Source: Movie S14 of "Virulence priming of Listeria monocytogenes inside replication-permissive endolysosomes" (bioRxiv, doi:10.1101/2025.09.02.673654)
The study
The authors infect human epithelial cell lines with Listeria and study eSLAPs, membrane-bound compartments in which some of the bacteria can stay for hours instead of moving early into the cytosol.

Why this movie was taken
It follows bacteria from eSLAPs; a companion movie follows bacteria from the early internalization vacuole. Live LoVo cells (human colon adenocarcinoma) stably express EYFP-CBD500 (magenta), a probe that binds the bacterial cell wall and is used to report bacterial contact with the host cytosol. The Listeria express mCherry (orange; MOI 20). Actin is stained with SPY650-FastAct (cyan). Single merged panel; spinning disk confocal, maximum projections of z-stacks, one every 2.5 min. The printed clock gives time post-infection, 4 h 30 to 7 h 05. Scale bar 10 µm.

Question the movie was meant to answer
Do the EYFP and actin signals around individual bacteria change over time, and if so, when does each change relative to the other?

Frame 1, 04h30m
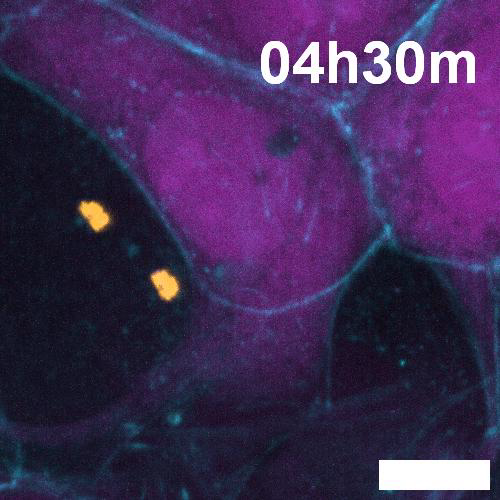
Listeria enters epithelial cells in a membrane vacuole. It classically breaks out early using the pore-forming toxin listeriolysin O and phospholipases, and its surface protein ActA then recruits host Arp2/3 to build an actin coat and later a comet tail. Bacteria in eSLAPs remain enclosed for hours instead. The experiment separates two steps of a late exit: EYFP-CBD500, made in the host cytosol, should reach the bacterial wall only once the membrane is breached, while FastAct shows whether the exposed bacterium then gathers actin.

At 4 h 30, two compact groups of mCherry bacteria, each about 3 µm long and 2 µm wide, have neither a clear EYFP rim nor an actin shell or tail. They are too broad for a single rod, so each probably already holds several packed bacteria. That fits bacteria still sealed in eSLAPs, though the membrane itself is unlabelled. The host matters here: the bacteria lie within a very dim area, bordered by cortical actin, that is most likely a LoVo cell expressing little probe, although a gap in the monolayer cannot be excluded from a projection. Scarce probe would make weak labelling harder to detect. Neighbouring cells contain abundant diffuse EYFP, brightest in what are probably nuclei, and cortical actin outlines their intact junctions, so the epithelium looks healthy.

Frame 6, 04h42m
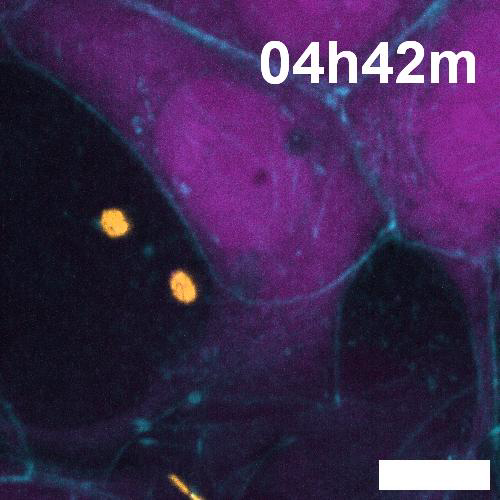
The two groups of Listeria stay confined, with no sign that either has reached the host cytosol. Neither gains a lasting EYFP-CBD500 rim, and neither builds an actin shell or tail; the faint actin spot beside the group farther from the cell border was already there at 4 h 30. Scarce probe in this host still weakens the EYFP evidence, but the lack of actin assembly independently fits enclosure.

Both groups drift about 1.5–2 µm together with the nearby cell border and a small actin spot between them, so the host is probably carrying them passively. Within each group the outline changes, one becoming rounder and the other briefly two-lobed, probably because bacteria turn or rearrange inside a shared compartment.

By 4 h 42, a separate slender bacterium, or an end-to-end pair, has come into view beyond the dim area. It shows no clear actin tail, so how it arrived is unknown, and nothing links it to the two groups.

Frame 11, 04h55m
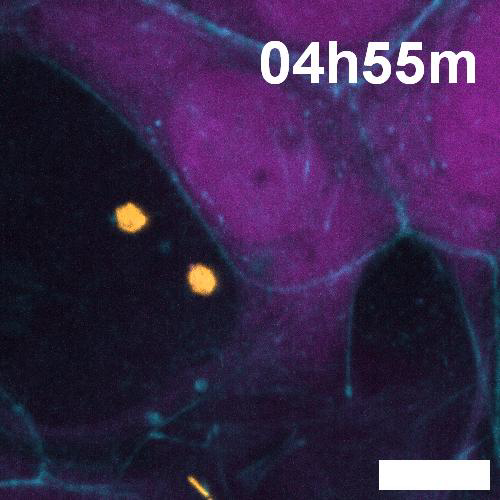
The Listeria in both groups still appear enclosed about 25 minutes into the movie, so this interval adds to the waiting time before any escape. Both groups nevertheless grow a little, by roughly 5–10% in projected area, the first hint that bacteria multiply inside. Neither gains an EYFP-CBD500 rim. A faint speck of probe does persist at one edge of the group nearer the cell border, where it has been since 4 h 30, but it does not spread around the bacteria; it may be a little probe at a small leak or in an adjacent structure, and it is not the labelling expected of a full breach. No new actin gathers either, and the old actin spot beside the other group persists. Both groups shift about another 1.5 µm with the advancing border and the spot between them, still consistent with passive carriage. The border-side group becomes rounder, probably because its bacteria rearrange.

The separate Listeria resolve into two rods joined end to end, probably daughters of a recent division. They bend, swing and leave and re-enter the view within minutes without an actin tail, so they may be loosely tethered or drifting; whether they are inside a cell is unclear.

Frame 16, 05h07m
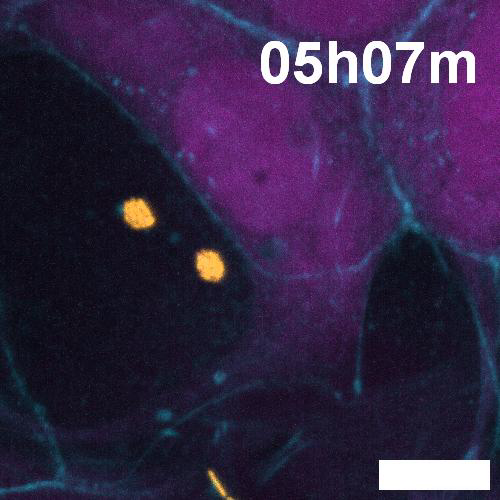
The Listeria in both groups still behave as enclosed bacteria about 37 minutes into the movie, and they keep multiplying or spreading slightly: each group gains another 8–9% in projected area and is now about a fifth larger than at 4 h 30. Neither acquires an EYFP-CBD500 rim; the faint speck of probe on the border-side group stays at its one edge and weakens rather than spreading. Neither assembles an actin coat or tail, and the actin spot beside the group farther from the border simply persists. With so little probe in this host, the lack of actin assembly remains the firmer evidence against cytosolic exposure.

Both groups move roughly another micrometre with the cell border and the actin spot between them. A landmark inside the neighbour's probable nucleus hardly moves, so this is probably border advance and passive carriage rather than stage drift.

At 4 h 57, a few slender bacteria, loosely joined, appear over the dim area away from both groups, and they are gone by 5 h 00. Such a brief visit, without actin, suggests extracellular bacteria drifting through the medium above the cells rather than escapees, since both groups remain intact. The two-rod pair, still moving in and out of view, may also be extracellular.

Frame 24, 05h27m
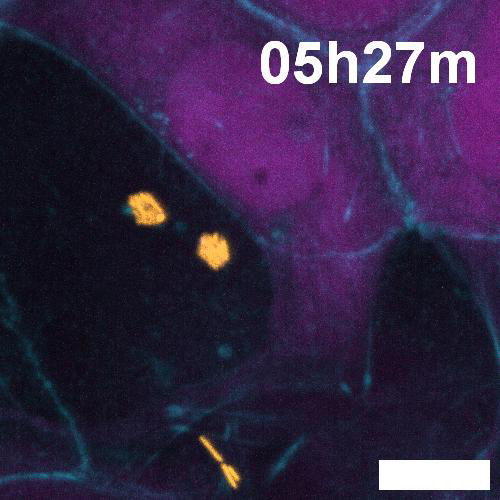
The Listeria in both groups remain enclosed nearly an hour into the movie, but they are probably multiplying. Each group spreads gradually, to roughly a fifth larger in projected area within 20 minutes, and its outline turns angular. The group farther from the border also opens a small dim gap in its mCherry signal, as if rods were packed around a space. Growth inside the eSLAP would explain this, and it need not be slow: in LoVo cells, Listeria in eSLAPs double about every 100 minutes, as fast as in the cytosol [PMC7580998]. Loosening or flattening of the cluster could add to the change in area. Neither group gains an EYFP-CBD500 rim or an actin coat, and the old actin spot persists, so there is still no sign of membrane rupture.

Both groups and the spot between them again move about 1 µm as the host border pushes into its neighbour, consistent with passive carriage.

The separate "pair" proves to include at least one more rod: it swings further into view and by 5 h 27 two rods lie side by side, probably a flexible chain folding at a septum. It forms no actin tail, so drifting or loose tethering still fits.

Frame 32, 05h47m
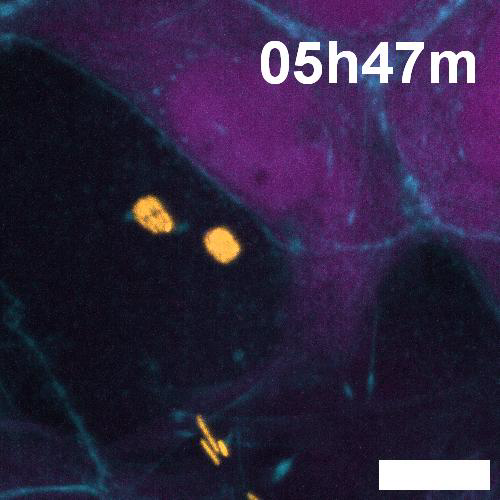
The Listeria in both groups remain enclosed at 5 h 47, and their compartments look fuller, with projected area up another 12–14% in 20 minutes. The border-side group changes from a jagged outline to a smooth oval by about 5 h 35–5 h 40, while the other lengthens slightly and shows several dim gaps between what are probably packed rods. Continued growth against a confining membrane that still keeps probe out would explain this, though rearrangement could contribute. Neither group gains an EYFP-CBD500 rim or an actin shell. The farther group now nearly touches the actin spot between the groups because it moved toward it, so this contact is not evidence of recruitment. The intense FastAct patch at 5 h 40 lasts one frame and is probably a drifting dye aggregate.

The host tip advances about 2 µm, but the groups move less and in slightly different directions, so they are probably not carried as one rigid unit.

The separate rods straighten into a jointed chain of at least three, then fold side by side, still without actin tails; this supports a loosely tethered, probably extracellular chain.

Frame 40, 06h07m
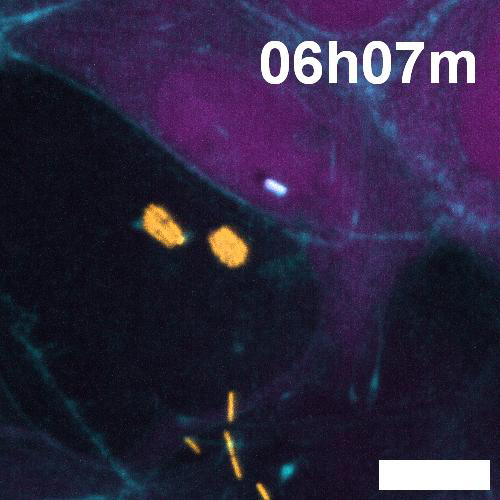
The two eSLAP groups still hold their Listeria, while a probe-labelled bacterium acquires host actin in the neighbouring cell. At 5 h 52 a single rod about 2 µm long lies across the border beside the border-side group, with strong EYFP-CBD500 but no FastAct above its surroundings. At 5 h 55 a rod of the same size, mCherry and EYFP level lies about 4 µm away over the neighbour's probable nucleus and now carries strong FastAct, first brightest at one pole, then more even by 6 h 00–6 h 07. It pivots nearly in place without a comet tail. If this is one bacterium, probe preceded actin, and the actin shell formed within about 2.5 minutes. A matching rod, also without actin, lay more than 20 µm away at 5 h 50, so it may be the same rod and the true lag longer. Neither link was followed continuously. Both groups were still compact and unlabelled, so nothing shows that it came from them; a pre-labelled bacterium drifting in from outside cannot be excluded.

Both groups keep enlarging without an EYFP rim or actin shell, consistent with growth in compartments still closed to probe. The farther group's tip now overlaps the old actin spot, probably through its lengthening. The loose chain spreads into scattered rods, still tailless.

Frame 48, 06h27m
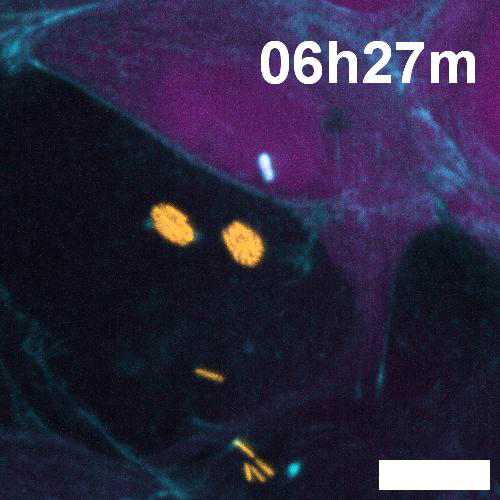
The single Listeria in the neighbouring cell now behaves more like a resident of that cell: over 20 minutes it keeps its strong EYFP-CBD500 and enveloping FastAct signal, turns gradually, and shifts about 2 µm with the nearby cell border. It lengthens from roughly 2.2 to 2.6 µm, which may be growth or a change in tilt. Without a comet tail, its actin shell has not become polarized enough to propel it.

An extracellular origin remains possible, however. At 6 h 25, a cluster of EYFP-positive bacteria crosses the dim area for one frame, its signals offset as if it moved between exposures, so some drifting bacteria probably already carry probe, perhaps released by dead cells.

The two eSLAP groups still lack an EYFP rim or actin shell. Both broaden slightly, and fine dim lines separate probable packed rods, consistent with continued growth in confinement. The farther group now has an old FastAct spot at each end. Both spots persist and brighten slightly, as cortical actin does too, but neither spreads around the bacteria, so they are not an actin shell. The loose rods regroup and drift without tails.

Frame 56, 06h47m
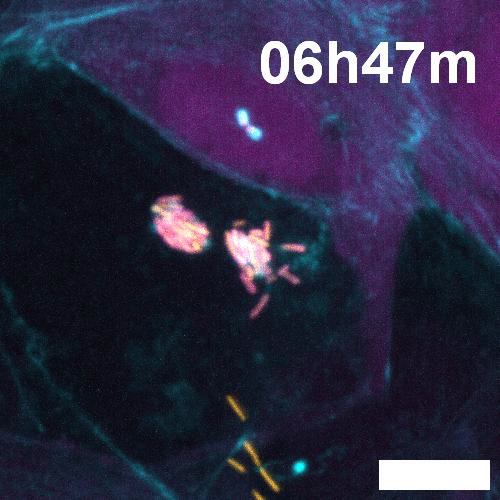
The eSLAPs appear to rupture, giving their Listeria abrupt access to host cytosol after more than two hours of observed confinement. The border-side group is still unlabelled at 6 h 42; by 6 h 45 EYFP-CBD500 covers it, and it has swollen by about a third in projected area while staying compact, as expected if a restraining membrane gave way. By 6 h 47 rods fan out several micrometres, and the farther group, unlabelled at 6 h 45, also acquires probe and loosens at one end. Exposure thus precedes dispersal in the first group. Near-synchronous breaching could reflect a shared host change or factors released by the first group, but neither is shown. Labelling now indicates that the dim area is a host cell with low but sufficient probe.

Actin follows quickly. By 6 h 47 FastAct has risen over roughly a third of the border-side group, more than overlap of mCherry and probe can explain, and it forms a distinct patch at one end. A trace at 6 h 45 is at the limit of detection, so the first recruitment lags probe by at most about 5 minutes. The first rods to leave carry EYFP without clear actin shells or tails, so tails have not driven this initial spread. The loose rods stay unlabelled, supporting an extracellular position.

The neighbour's bacterium lengthens to about 3.2 µm and pinches and bends at mid-cell, its FastAct weakest there, consistent with division; it shifts about 4 µm without a tail.

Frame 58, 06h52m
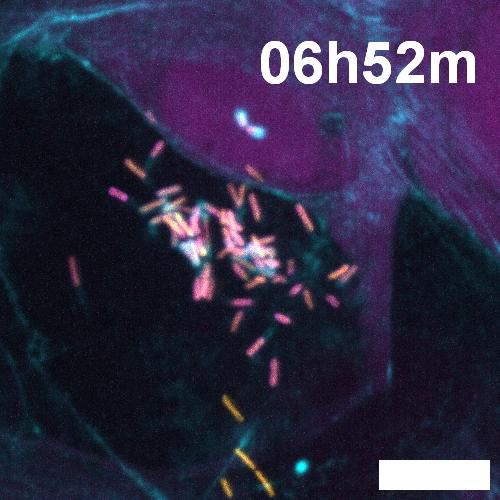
The freed Listeria now spread through the host cytosol and use its actin. By 6 h 50 the farther group opens along its length, and by 6 h 52 dozens of rods scatter from both groups, as expected if a small founding population had multiplied inside each compartment for hours. Nearly all scattered rods carry EYFP-CBD500, at uneven levels, perhaps because scarce probe is shared among many walls.

FastAct spreads within both group remnants; in the farther group it now covers about a third of the bacteria, roughly 5 minutes after probe appeared there. Faint FastAct streaks also trail a few outlying rods, probably early comet tails. Tails thus become visible about 5–7 min after EYFP first marked the border-side group, consistent with exposure preceding ActA-driven assembly. One rod with such a streak appears about 10 µm from the nearest previously visible bacteria within one frame, fast enough for actin propulsion, though most rods lack a clear tail and may have been pushed or drifted.

A few rods overlap the neighbour's border, but entry cannot be judged in projection. That cell's bacterium remains pinched but unseparated.

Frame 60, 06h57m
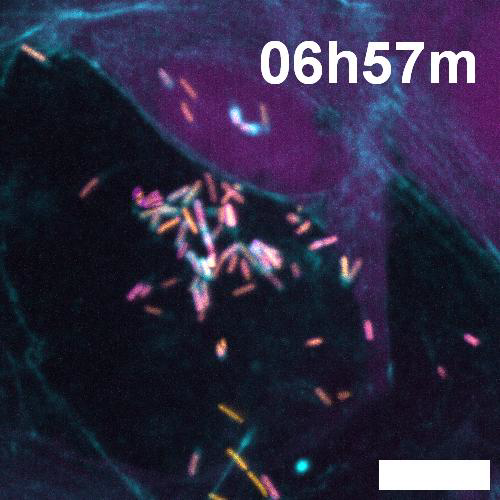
The freed Listeria shift from spilling out to moving on actin, and by 6 h 57 a few lie about 20 µm from the remnants of the groups. An EYFP-positive rod in the otherwise empty part of the host trails a curved FastAct tail about 4–5 µm long, a record of its path and the clearest sign yet of actin propulsion. In the remnants, rods separate and FastAct outlines more of them individually. These rods move little, probably because their actin shells have not yet become one-sided or because they are crowded.

By 6 h 57 four rods overlie the neighbour's nucleus, and others have passed the far side of its narrow arm. Cell-to-cell spread is possible, but most of these rods lack actin. The exception is an EYFP-positive rod at the edge of the nucleus whose FastAct rises by about half between 6 h 55 and 6 h 57 while it shifts less than 1 µm, so an individual freed bacterium appears to build its shell after labelling. It still has much less actin than the resident bacterium. These rods may lie in protrusions, or in the first host above or beneath its neighbour.

The resident bends further without separating. The loose chain stays unlabelled even as EYFP-positive rods pass close by, again favouring an extracellular position.

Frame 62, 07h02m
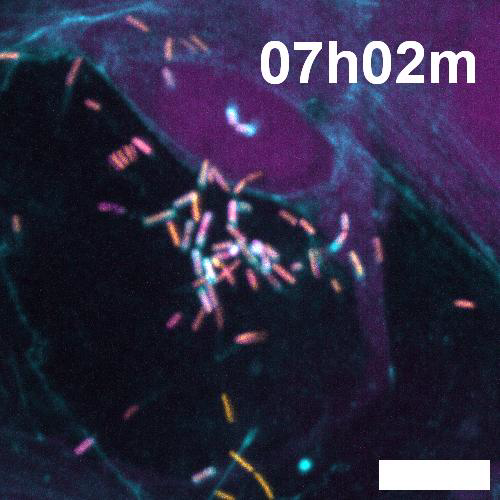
The freed Listeria now disperse through nearly the whole host, a growing minority on polarized actin, about 17 minutes after probe first marked the border-side group. At 7 h 00 an outlying rod trails a curved FastAct tail about 5 µm long; by 7 h 02 other tailed rods lie near the host tip and below the remnants, while rods reach the opposite border. This supports exposure first, then actin shells, then one-sided tails.

Polarity alone does not ensure travel: a rod beside the neighbour's narrow arm has intense FastAct at one pole but moves under 1 µm, perhaps because it is wedged against a membrane. A striped rod image probably records sideways movement during the z-stack, suggesting passive drift rather than tail-driven motion. In the remnants, many actin-outlined rods barely shift.

Most rods over the neighbour's nucleus have moved toward or beyond its edge without clear tails, while one keeps a moderate actin shell there and stays almost in place, so true entry remains unproven. The resident stays pinched but unseparated, and the loose chain remains unlabelled.

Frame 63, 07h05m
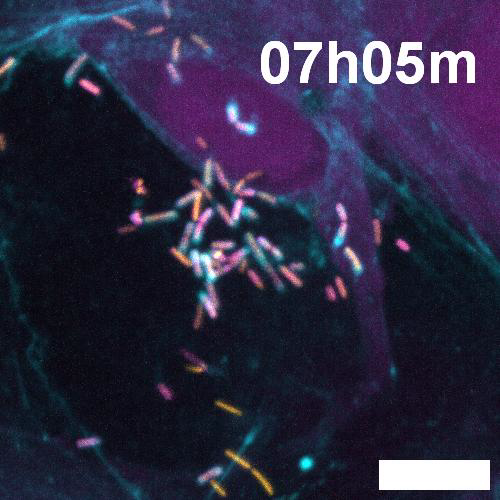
The freed Listeria keep separating 20 minutes after probe first appeared, but only some show actin-driven movement. FastAct still outlines most rods in the remnants, and several carry it as a one-sided cap; a rod near the host tip is now coated along its length. Along the neighbour's border, an end-to-end pair lies about 4 µm from where a pair lay one frame earlier. Whether it is the same pair is uncertain, and the actin patches beside it were already on that border before the change, so they are not a tail it left behind. Many coated rods barely move, including the polarized one beside the neighbour's arm, which looks jointed and may be dividing. Some untailed outlying rods relocate between frames, so drift contributes.

A few rods in the remnants still carry little EYFP-CBD500, probably through competition for scarce probe, although incomplete exposure is possible. The loose chain remains unlabelled, again fitting an extracellular position. The neighbour's resident stays pinched, and entry by other rods remains unproven.

In the border-side group, probe access came first, with FastAct rising within the group at most about 5 minutes later as rods began to disperse, and one-sided tails after that; 2.5-minute sampling cannot exclude faint actin recruitment coinciding with exposure.

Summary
Listeria in eSLAPs are sheltered from host cytosol, so they meet neither the EYFP-CBD500 made there nor the host actin machinery. In other work, YFP-CBD stays off eSLAP bacteria until rupture [PMC7580998], and surface ActA then recruits Arp2/3, building an actin shell that can polarize into a propulsive tail. Here, two compact groups in a probe-poor LoVo cell stayed without a probe rim or actin shell from 4 h 30 to 6 h 42, apart from a faint, non-spreading speck of probe on one. Meanwhile each roughly doubled in projected area, about a threefold gain in estimated volume, which fits bacteria doubling about every 80–100 minutes inside compartments still closed to probe; the membrane itself is unlabelled. EYFP covered the border-side group by 6 h 45, when it also swelled, and reached the other by 6 h 47, as rods spilled out and FastAct rose in the first group. By 6 h 52 dozens of EYFP-positive rods had scattered and faint FastAct tails appeared. By 7 h 05 many rods had actin shells or one-sided caps, and a minority had moved on tails; others barely moved or drifted. A loose chain stayed unlabelled throughout, probably outside the cells.

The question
Yes: both signals change, EYFP-CBD500 first. The border-side group is unlabelled at 6 h 42 and covered by EYFP at 6 h 45, before it disperses. FastAct is clearly raised over about a third of it at 6 h 47, so the earliest recruitment lags by at most about 5 minutes; tails follow at 6 h 50–6 h 52, and shells become common by 6 h 57–7 h 05. The farther group repeats the order: probe at 6 h 47, then actin spreading by 6 h 52. Bacteria differ, since many labelled rods still lack clear actin at the end. Single-bacterium evidence is limited but agrees: an EYFP-positive rod without actin at 5 h 52 matches the rod that carries strong FastAct in the neighbour at 5 h 55, and a freed rod over that nucleus gains FastAct after labelling. Packed rods cannot be tracked through rupture, the 5 h 52 to 5 h 55 identity is inferred, a trace of actin at 6 h 45 cannot be excluded, and the two ruptures come from one host cell.

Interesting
1. The two eSLAPs opened within about one frame of each other. The paper's galectin-3 movie shows something similar: two neighbouring eSLAPs both broke down within about two frames. A shared host change, or listeriolysin O or phospholipases from the first group, could trigger the second; coincidence is possible. Confidence is low with so few pairs. Rupture intervals could be measured in many multi-eSLAP cells, with faster imaging, a galectin-3 reporter and toxin or phospholipase mutants.

2. The groups grew steadily before release, and the first swelled by about a third as probe entered, so crowding might strain the membrane. Growth is likely; a causal role is a guess. Groups could be measured in 3D with a membrane marker, testing whether size predicts rupture and whether slowing bacterial division delays it.

3. The neighbour's bacterium kept an actin shell for over an hour without a tail, while lengthening from 2 to about 3.2 µm and pinching, whereas some freed rods polarized within minutes. Local crowding, ActA distribution or division might prevent symmetry breaking. The difference is clear, but its cause and the bacterium's cytosolic location are not. Tagged ActA, membrane labelling and tracking across many cells would help.

